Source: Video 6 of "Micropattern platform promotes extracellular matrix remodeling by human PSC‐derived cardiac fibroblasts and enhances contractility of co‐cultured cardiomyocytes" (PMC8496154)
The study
The authors culture cardiomyocytes derived from human induced pluripotent stem cells (line DF19-9-11T), alone or together with cardiac fibroblasts from the same line, on soft (10 kPa) PDMS printed with extracellular matrix protein in a 15° chevron pattern of 30 µm lanes and bridges. They examine cell alignment, matrix, calcium signals and mechanical function.

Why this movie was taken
It is an example of the bright field recordings used to assess mechanical function of the patterned cultures; displacements between frames are measured by digital image correlation. It is a single, label-free greyscale view, so no colour reports a marker. Cells attach preferentially to the printed matrix and not readily to the bare PDMS between. Cultures were kept at 37 °C and 5% CO2 and not paced. The methods give 18.9 frames per second; no clock is printed. Scale bar 100 µm. The text does not say whether fibroblasts are present in this movie, or the culture day.

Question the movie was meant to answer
What movement, if any, do the patterned cells show, where, in which direction, and with what timing?

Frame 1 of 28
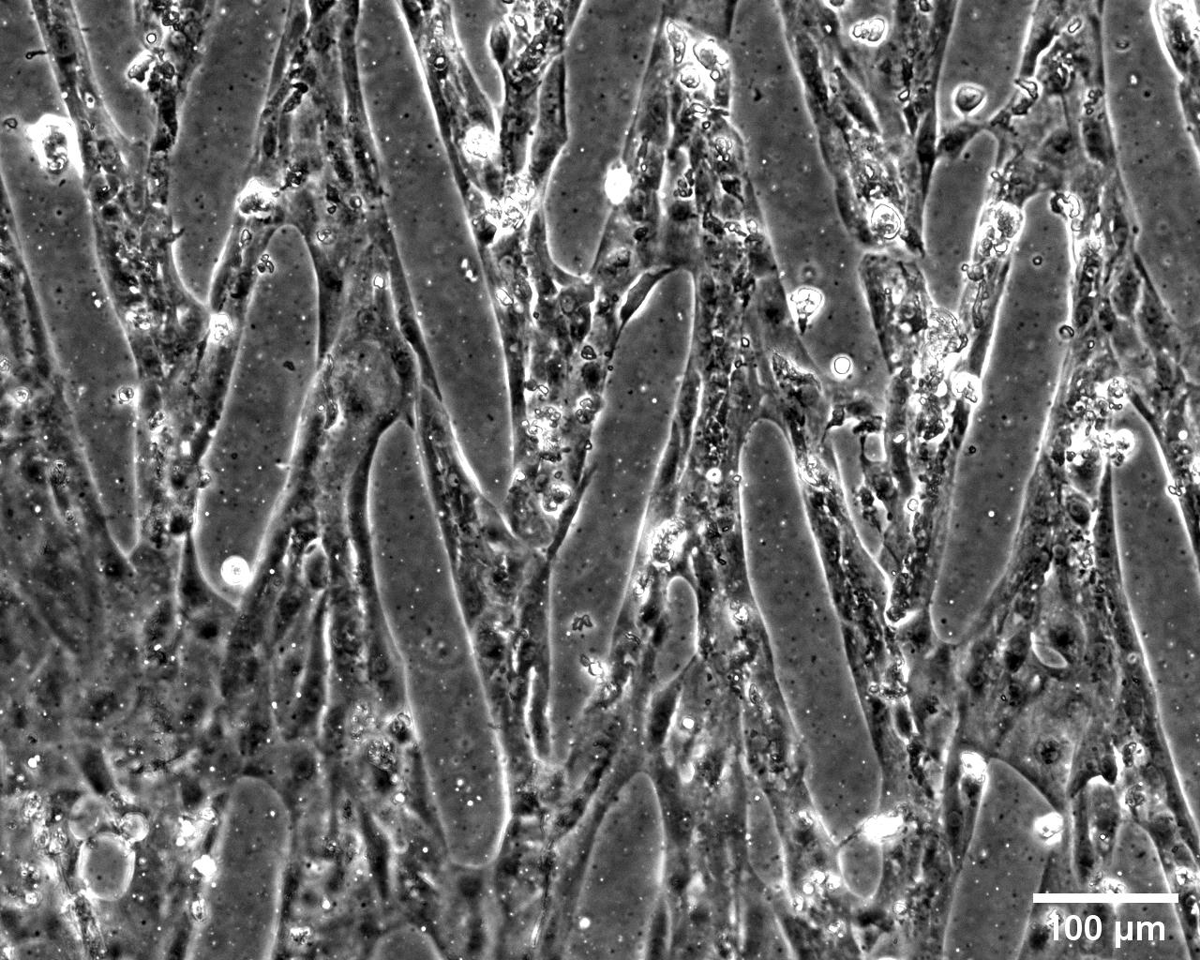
Stem-cell-derived cardiomyocytes, possibly with fibroblasts, have formed a continuous branching tissue here, because they hold on to the printed matrix and largely leave the bare PDMS open as smooth, elongated islands. Within the lanes most cell bodies and edges run along the lane axis, tilting one way and then the other with the chevron, and cells join neighbouring lanes around the island tips. Toward the lower left the cells form a broader sheet with less obvious alignment, so they have probably spread beyond the pattern there. Rounded, refractile cells and clumps on the lanes are probably dead or poorly attached.

In cardiomyocytes generally, an action potential lets in calcium, which triggers more release from the sarcoplasmic reticulum; myosin then shortens the sarcomeres, and calcium removal lets them relax. Gap junctions pass excitation between cells, and adhesions transmit force to neighbours and to the substrate, which at 10 kPa is soft enough to yield. These cultures are unpaced, so any beat must arise spontaneously.

The recording tests whether the tissue shortens, where, and along which axis. One frame cannot show whether the cells are resting or contracted, nor can contrast alone separate myocytes from fibroblasts, so this is only the positional reference for what follows.

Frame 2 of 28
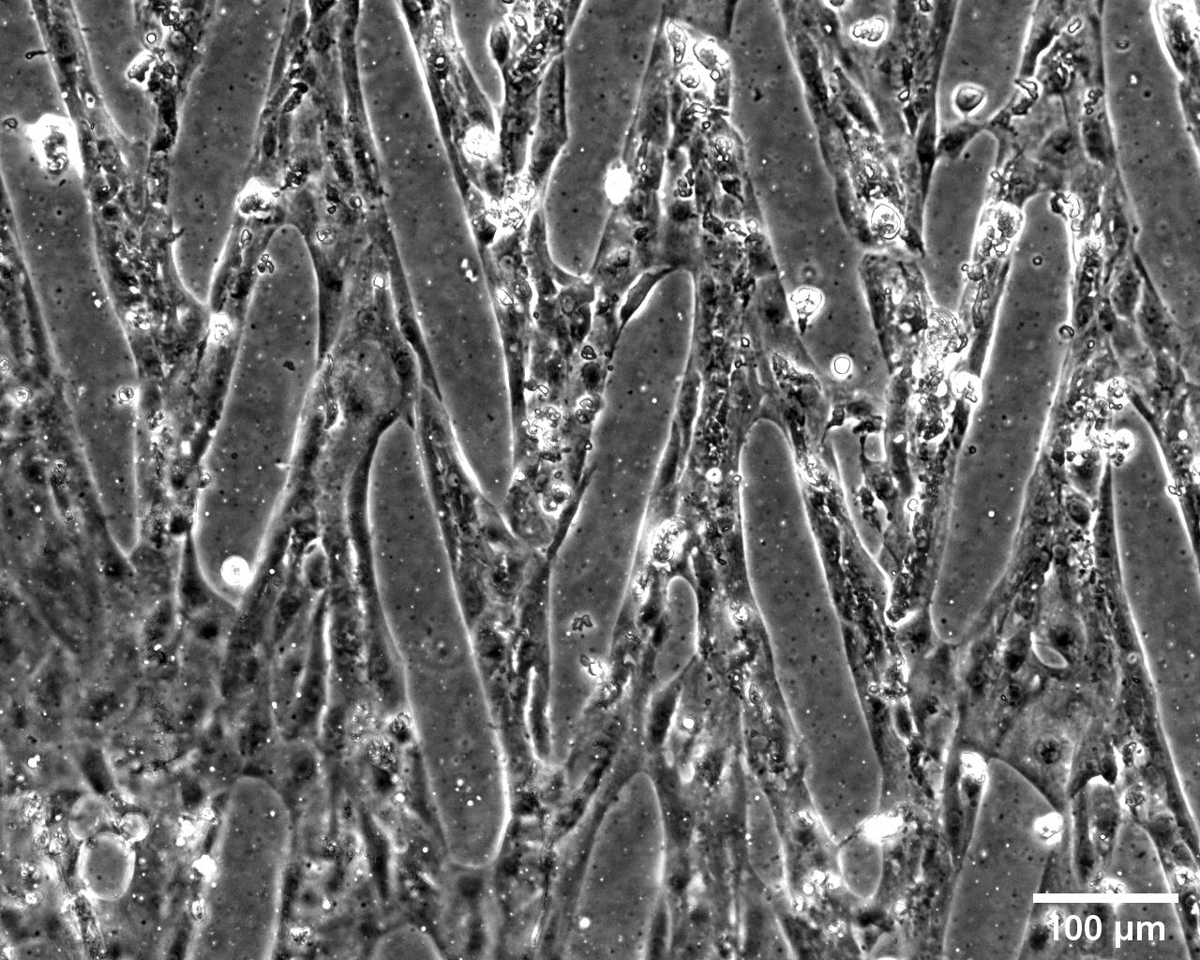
The tissue shows no clear shortening over this interval. Cell edges, lane junctions and the rounded cells on the lanes keep their positions relative to one another and to the marks on the bare PDMS, including around the lane junctions in the upper right half of the field.

If these are consecutive recorded frames, only about 53 ms has passed. That is brief compared with a typical stem-cell-derived cardiomyocyte contraction and relaxation, which usually takes several hundred milliseconds. The myocytes are therefore probably in the quiet period between spontaneous beats, with cytosolic calcium low and few crossbridges cycling. A contraction held near its peak would also look still, as would shortening too small to see by eye, so rest is not yet proven. The stillness does provide a stable reference, against which any later displacement of the lanes can be judged.

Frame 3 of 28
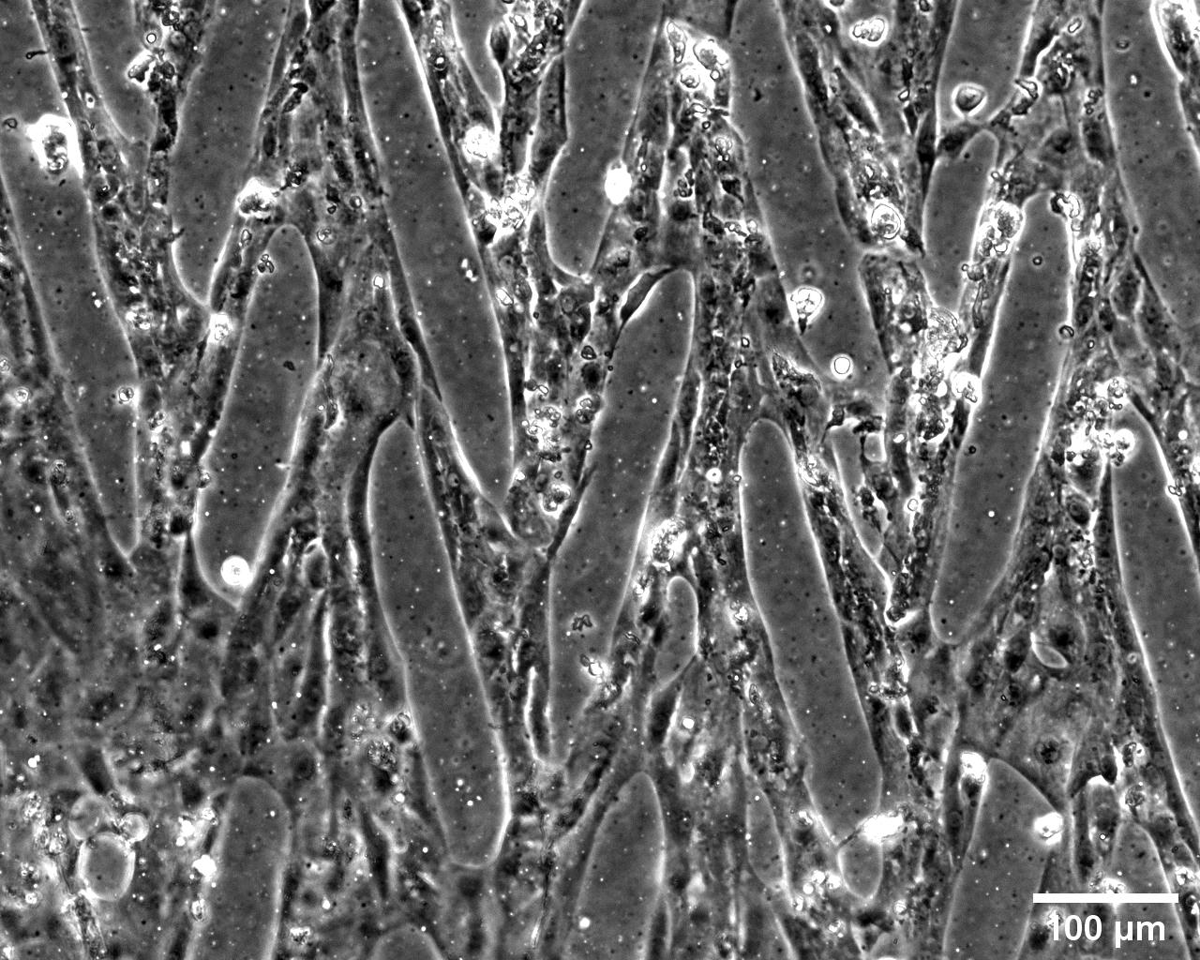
The tissue still shows no visible shortening. Around the broad lane junction in the left half of the field, the cells that converge above the bare island, the thin strands along the lane edges and the attached rounded cells all keep their spacing from one another and from marks on the bare PDMS. The lanes there neither narrow nor pull along their axis.

If the frames are consecutive, the cells have now been still for about 106 ms. In stem-cell-derived cardiomyocytes, the rise of a twitch usually moves cells visibly within such a time, so this stillness slightly favours the rest between spontaneous beats, probably with low cytosolic calcium and little crossbridge cycling. A sustained plateau of contraction, or movement too small to see by eye, remains possible, and only a later displacement can show which state this is.

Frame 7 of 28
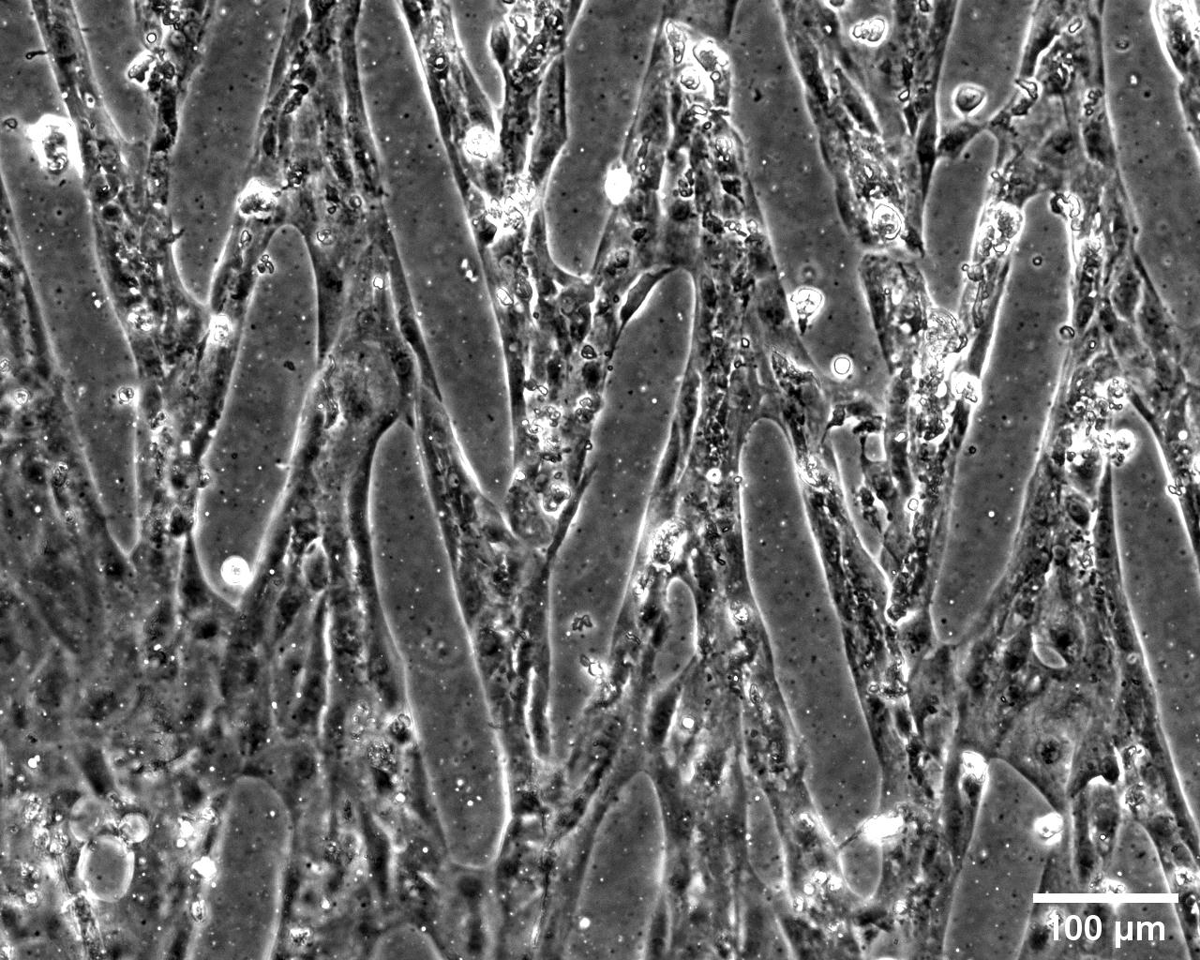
The tissue has begun what is probably a spontaneous contraction, and it involves lanes across the whole field rather than one corner. Cells hold still through frame 5, stir faintly in frame 6, and by frame 7 about half the tissue has moved by 0.25 µm or more, with the most mobile cells shifting 0.8 µm or more. Directions differ from place to place: cells in the lane at the far left move down it while the sheet below moves slightly up toward them, and cells at the left-central junction and the top of the central lane also move down their lanes. Bare PDMS between the lanes hardly shifts, so this is deformation of the cell layer and not whole-field drift.

If frames are consecutive, most of this movement develops within one or two steps of 53 ms, far too fast for migration. Neighbouring cells drawn toward each other from a still baseline fit the rising phase of a twitch, with calcium probably now activating crossbridges and adhesions passing the pull along the joined lanes. Relaxation from an earlier contraction is less likely but can only be excluded by a return to the starting positions.

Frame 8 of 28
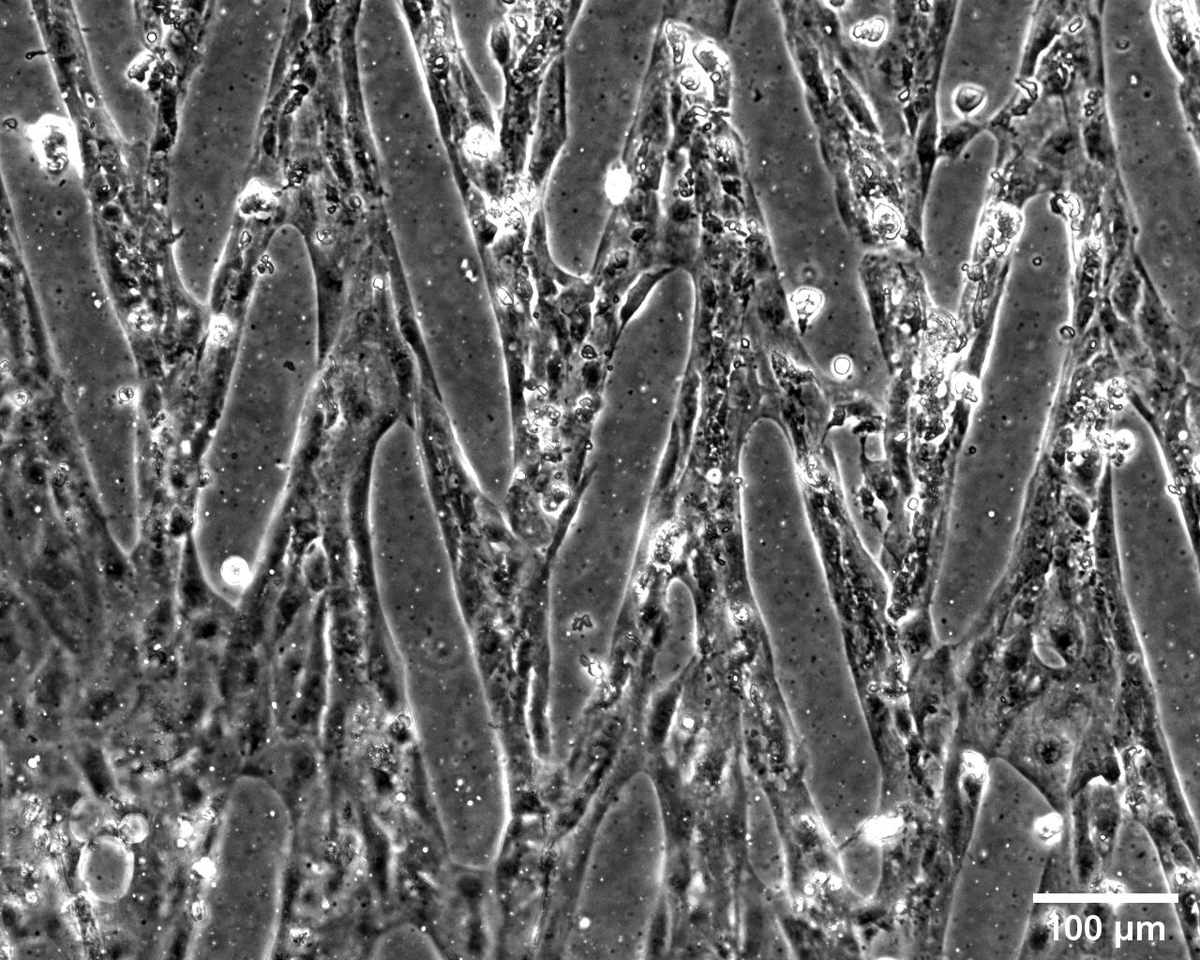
The tissue goes on contracting over this interval. The typical cell displacement from rest grows from about 0.24 to 0.38 µm, and the most mobile cells from about 0.8 to nearly 1.2 µm. The cells at the left-central junction and at the top of the central lane move further down their lanes, and those in the lane beside the lower part of the central island move further up theirs. Each area largely continues in the direction it had taken by frame 7, while the bare PDMS stays nearly still.

If the frames are consecutive, this is one step of about 53 ms, within roughly 160 ms of the last still frame. Steady growth of the same local pattern fits a twitch that is still building force, with more crossbridges probably attaching as calcium stays high. The pull now works against stretched neighbours, matrix and the soft substrate. No return has been seen yet, so the beat is not complete.

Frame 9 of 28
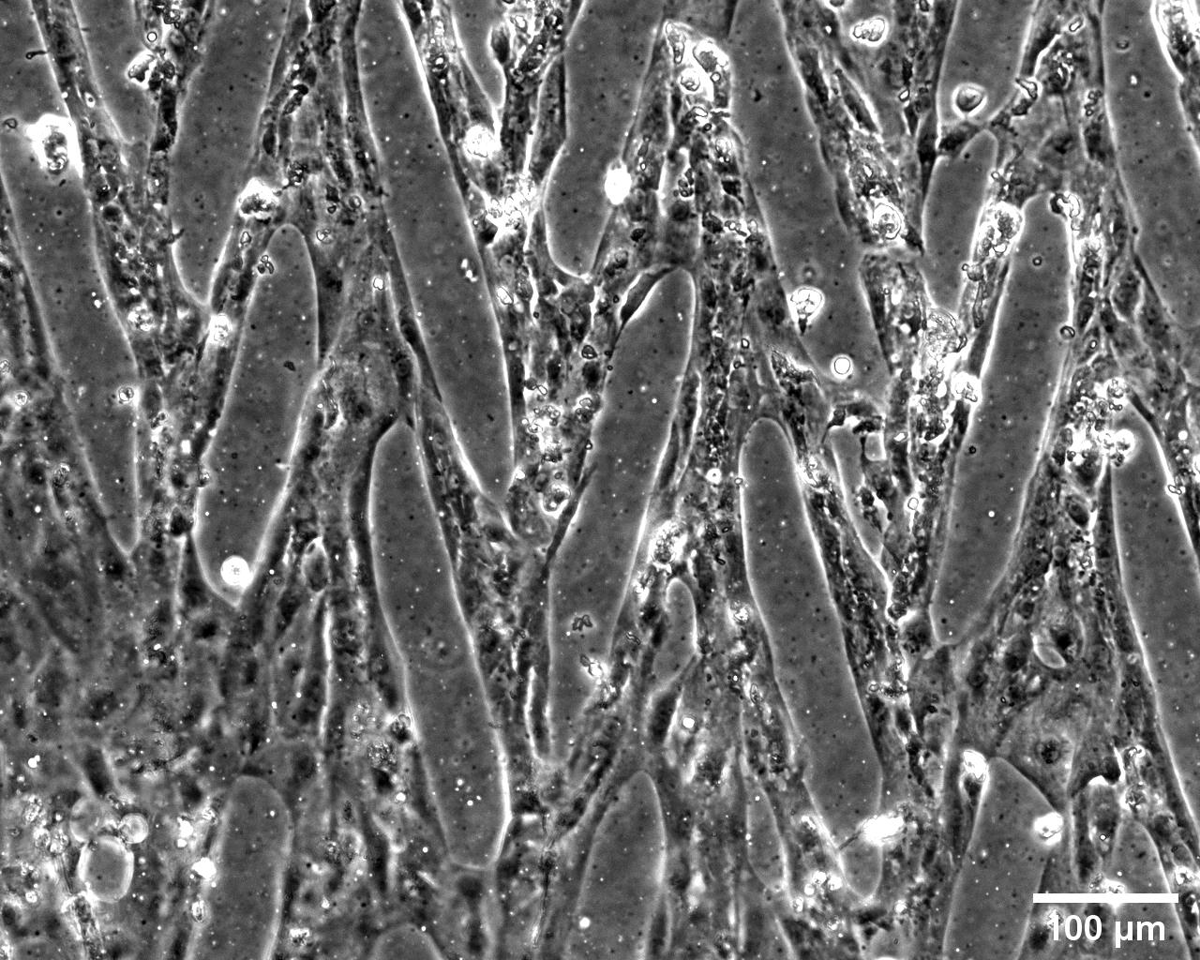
The tissue shortens further, but each step is now smaller. Typical displacement from rest reaches about 0.45 µm and the most mobile cells about 1.4 µm. The upper-right lanes have joined in: cells bridging the ends of the bare islands there have also left their starting positions, by about as much as cells in the other lanes. Cells around the small gap right of centre move too. Bare PDMS beside them stays almost unmoved.

If the frames are consecutive, about 210 ms have passed since the last still frame. A slowing approach to the crest fits a twitch in which crossbridge tension is coming into balance with the stretched matrix, substrate and neighbouring cells. All parts of the field have crossed half of their present displacement within about one frame of each other. That argues for activation shared through the joined lanes, probably by current passing between coupled cells, although no voltage or calcium is visible here.

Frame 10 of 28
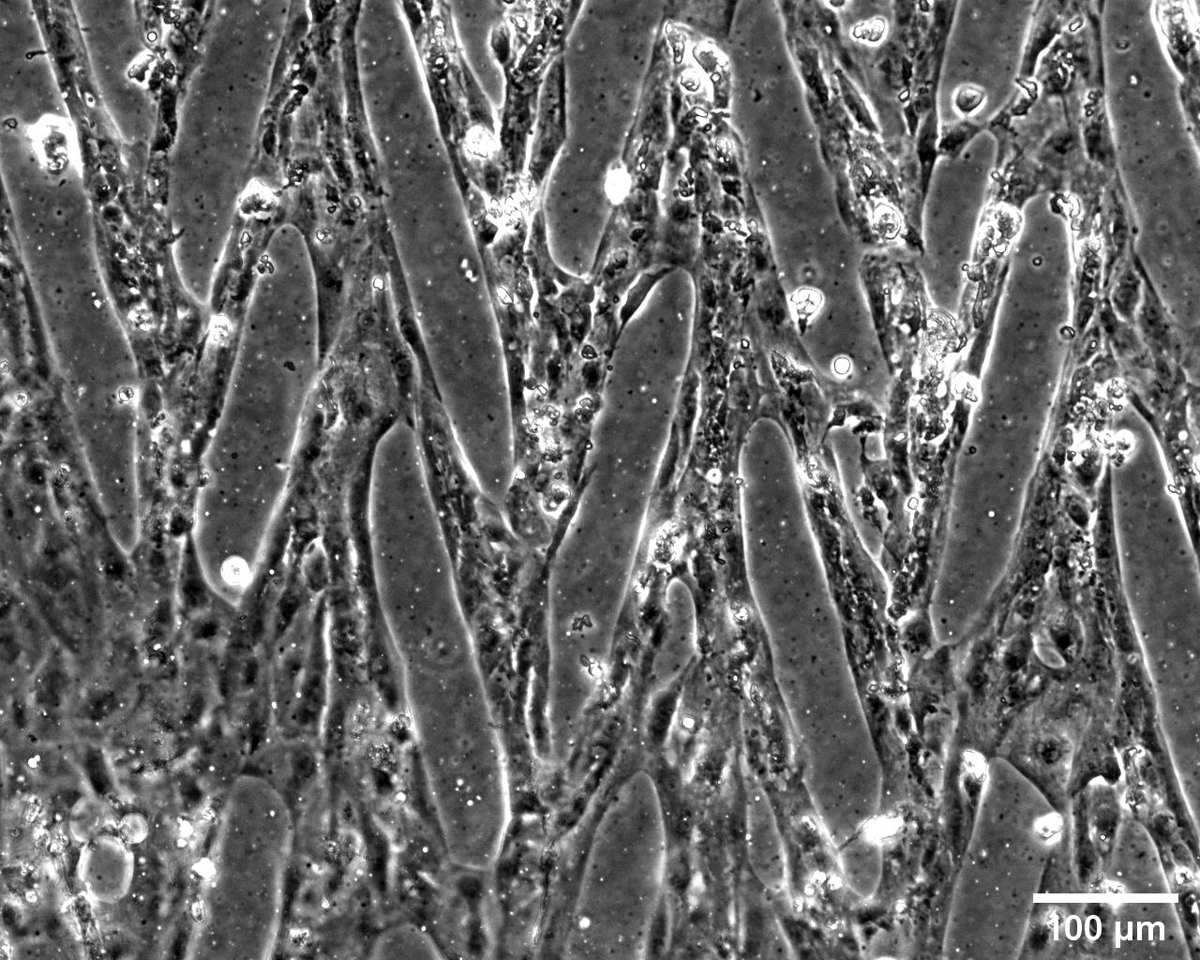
The tissue is still shortening slightly and nears the crest of the contraction. Typical displacement from rest rises only from about 0.45 to 0.5 µm. The cells at the left-central junction, the cells above the upper-left island tip and the lower-left sheet all hold or slightly extend the positions they had reached. None of them has begun to move back.

If the frames are consecutive, the rise has taken roughly 210 to 265 ms from the last still frame. In single stem-cell-derived cardiomyocytes followed by image correlation, the contraction phase lasted about 160 to 450 ms [PMC3984432], so this pace is ordinary. The slowing probably means that crossbridge force is nearly balanced by the elastic load of the matrix, substrate and neighbours while calcium is still high enough to keep myosin cycling. Relaxation should follow as calcium is pumped back into the sarcoplasmic reticulum.

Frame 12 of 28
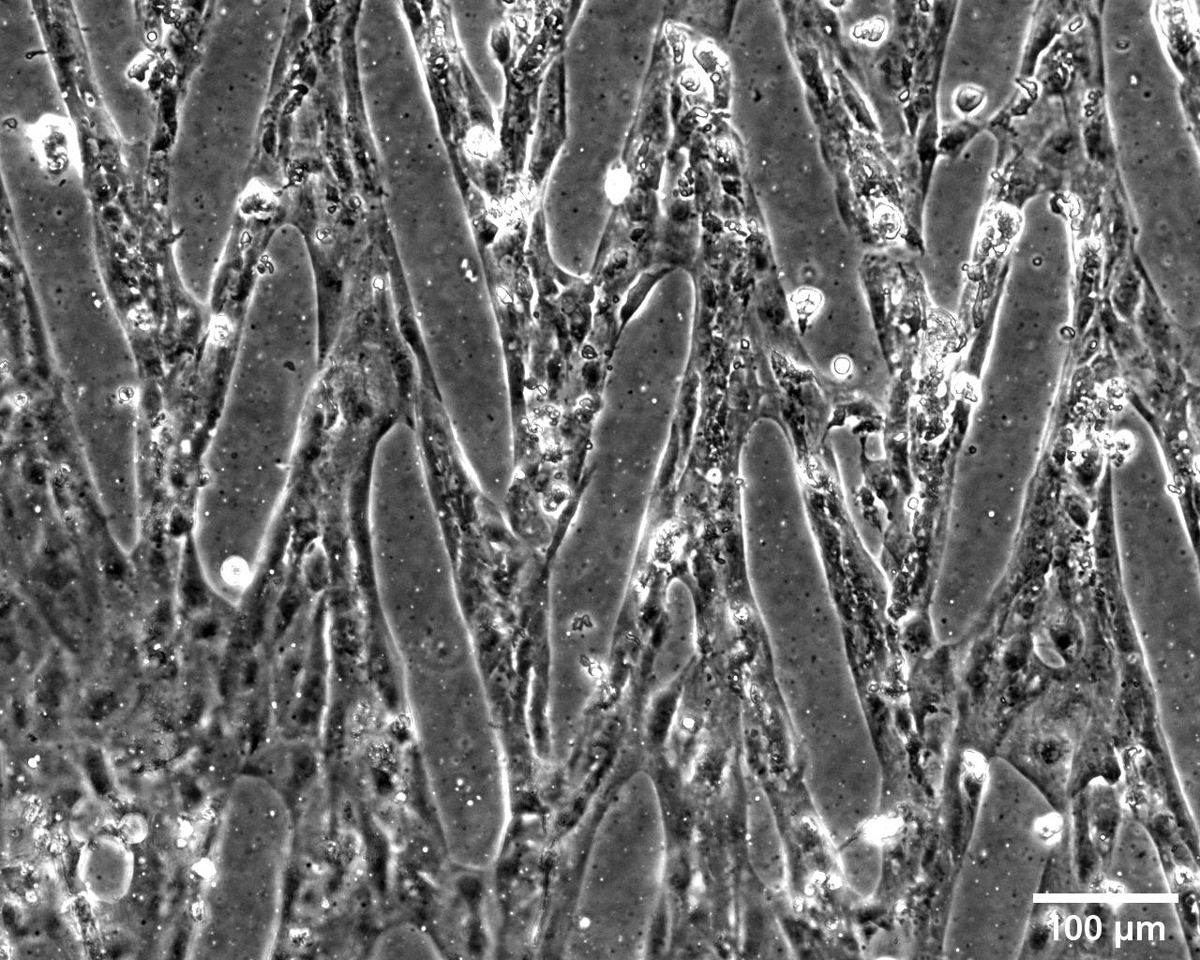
The tissue reaches the crest of its contraction and almost stops moving. Typical displacement from rest is now about 0.5 µm, about one cell region in twenty has moved 1.6 µm or more, and a few spots exceed 2 µm. Larger movements lie mainly along the lanes, but in opposing directions: the left-central junction is pulled down its lane, while cells in the lane below it and beside the lower central island are pulled up theirs. Cells are thus gathered toward local points within the network, with no single direction for the whole sheet.

If the frames are consecutive, about 370 ms have passed since the last still frame. At the crest, crossbridge tension is probably balanced by the stretched cells, matrix and substrate. The centres of the bare islands have moved less than 0.1 µm, so the deformation is concentrated in the cell layer and whatever lies directly beneath it.

